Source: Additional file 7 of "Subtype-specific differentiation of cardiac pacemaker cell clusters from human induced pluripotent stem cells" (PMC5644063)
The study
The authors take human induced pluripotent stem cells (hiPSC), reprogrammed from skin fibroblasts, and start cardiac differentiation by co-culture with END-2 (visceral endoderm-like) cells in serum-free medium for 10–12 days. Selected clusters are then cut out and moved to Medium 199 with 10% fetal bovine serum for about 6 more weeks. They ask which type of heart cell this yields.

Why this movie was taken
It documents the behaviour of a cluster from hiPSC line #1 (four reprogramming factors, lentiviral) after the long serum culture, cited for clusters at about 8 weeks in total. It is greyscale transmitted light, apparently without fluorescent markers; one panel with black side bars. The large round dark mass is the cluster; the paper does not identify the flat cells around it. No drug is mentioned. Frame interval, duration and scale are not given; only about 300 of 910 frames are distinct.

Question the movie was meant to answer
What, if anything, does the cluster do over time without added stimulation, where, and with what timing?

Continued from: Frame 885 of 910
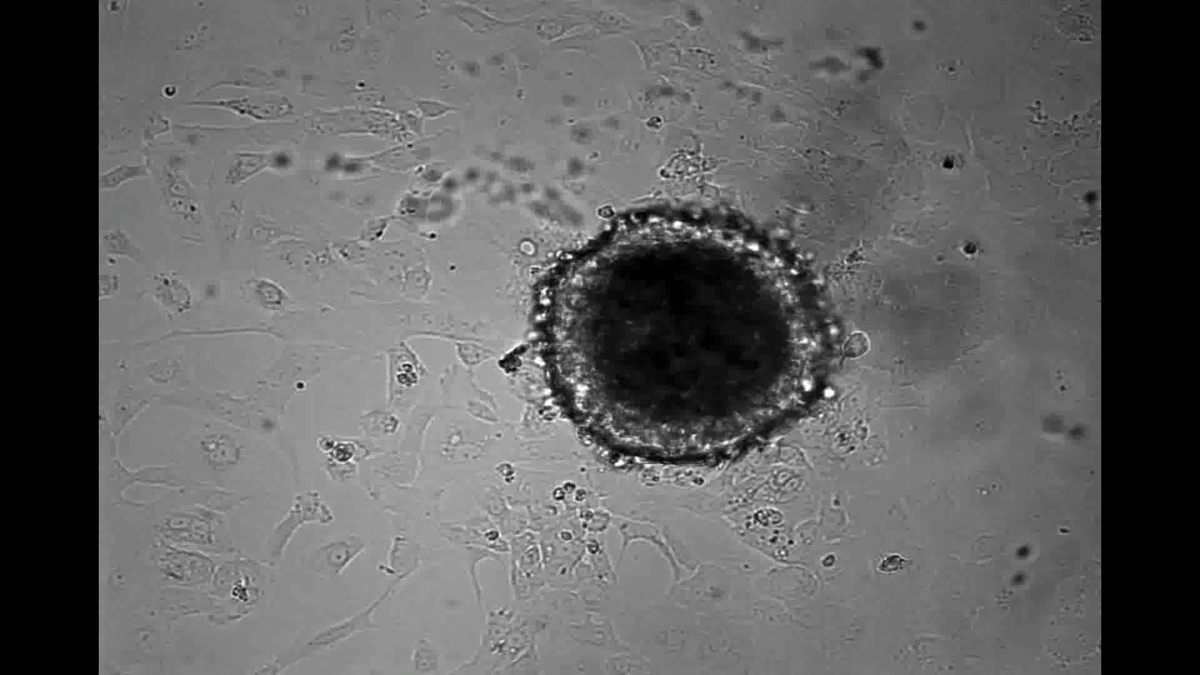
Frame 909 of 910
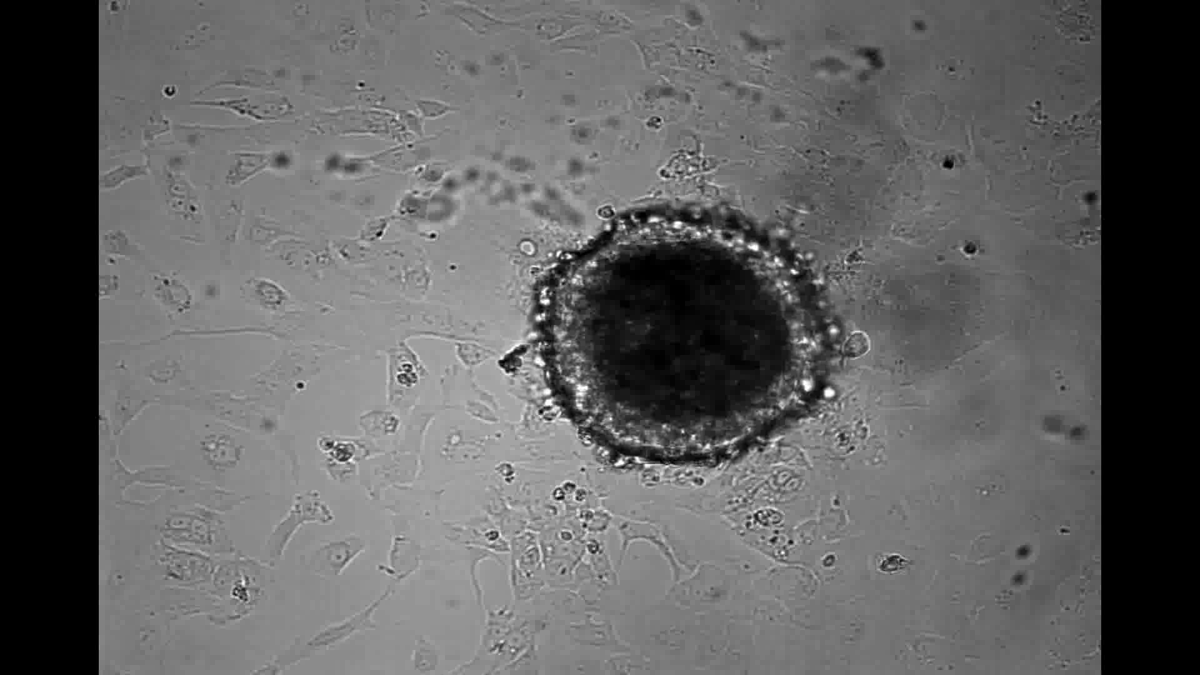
The cluster beats once more, starting near frame 894, and ends the movie at rest. The contraction has its usual size and the recoil is over well before frame 909. The movie stops shortly before the next beat would be due.

Across the movie the cluster beats 42 times, about every 21.7 frames, without skipped beats, bursts or loss of strength. Each beat rises within about one new image, is halfway relaxed after 6 to 8 frames and leaves the tissue still for nearly half of the cycle. The whole mass moves together, mostly by swinging the side away from the dark fragment toward it, and pulls on what is attached. With no stimulus mentioned, this fits spontaneous firing spreading through coupled cardiac muscle. Whether nodal-type cells or immature working cardiomyocytes start it would need electrical or calcium recordings and cell-type markers.

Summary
The system is a dense cluster of hiPSC-derived cells, almost certainly containing coupled cardiac muscle, with a refractile rim and flat, unidentified cells around it. The cluster beats steadily through the whole movie: 42 contractions, the first near frame 4 and the last near frame 894, about 21.7 frames apart. Shortening takes about one new image (roughly 3 frames); half the movement is lost 6 to 8 frames after the start, and the tissue is practically still again by about 12. In known cardiac tissue, a spontaneously depolarising cell fires, gap junctions spread the action potential, and calcium shortens the myofilaments; calcium removal and elastic recoil then restore the shape.

Each beat swings the side facing away from the small attached fragment inward by a little over 1% of the core's width, and the rim there moves with it. The core shifts more than it narrows (about 0.6%). The fragment and cells stuck to the margin are tugged; cells lying clear of the cluster do not move. Beat size and resting width do not change, so there is no fatigue and no compaction.

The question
The movie answers it: without added stimulation (none is mentioned), the cluster contracts rhythmically, as one mass, from beginning to end. No beat is skipped. Single intervals range from 18 to 26 frames, but the beats stay within about 3 frames of an even spacing, which the slow image refresh can largely explain. All parts start moving within the same image, so no conduction wave or starting site can be resolved. The companion movie, of a cluster from hiPSC line #2, also beats regularly, every 10.6 frames of its own file; the two rates cannot be compared without time scales.

The rate in real time is not known. If the file plays in real time at 30 frames per second, a guess, it would be about 83 beats per minute. Automaticity fits, but pacemaker identity does not follow: in other hiPSC-derived cardiomyocytes, low inward rectifier current leaves cells firing spontaneously [PMC6990378], and nodal and working-muscle traits mix in single cells [PMC8699770].

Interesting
1. The beat is lopsided: the core's far side moves more than twice as far as its fragment side. Attachment may be firmer on one side, the muscle may be uneven, or the mass may tilt. The asymmetry is clear, its cause is not. Sections stained for troponin and traction-force imaging would test it.

2. The core's fragment side relaxes slightly later than its far side (half recovery about 8 against 6.5 frames). This may be mechanical or reflect slower calcium removal. Confidence is low because images refresh only about every 3 frames. Fast calcium imaging with motion tracking would separate the two, and could also find where each beat starts.

3. One granular cell lying apart from the cluster changes from oval to pointed and its contents rearrange, while others stay almost unchanged. Over only 42 beats, probably a minute or so at a usual rate, blebbing or rolling seems likelier than crawling. It may be dying or alive. The change is fairly clear, its cause is not; a viability dye and annexin V stain would test it.

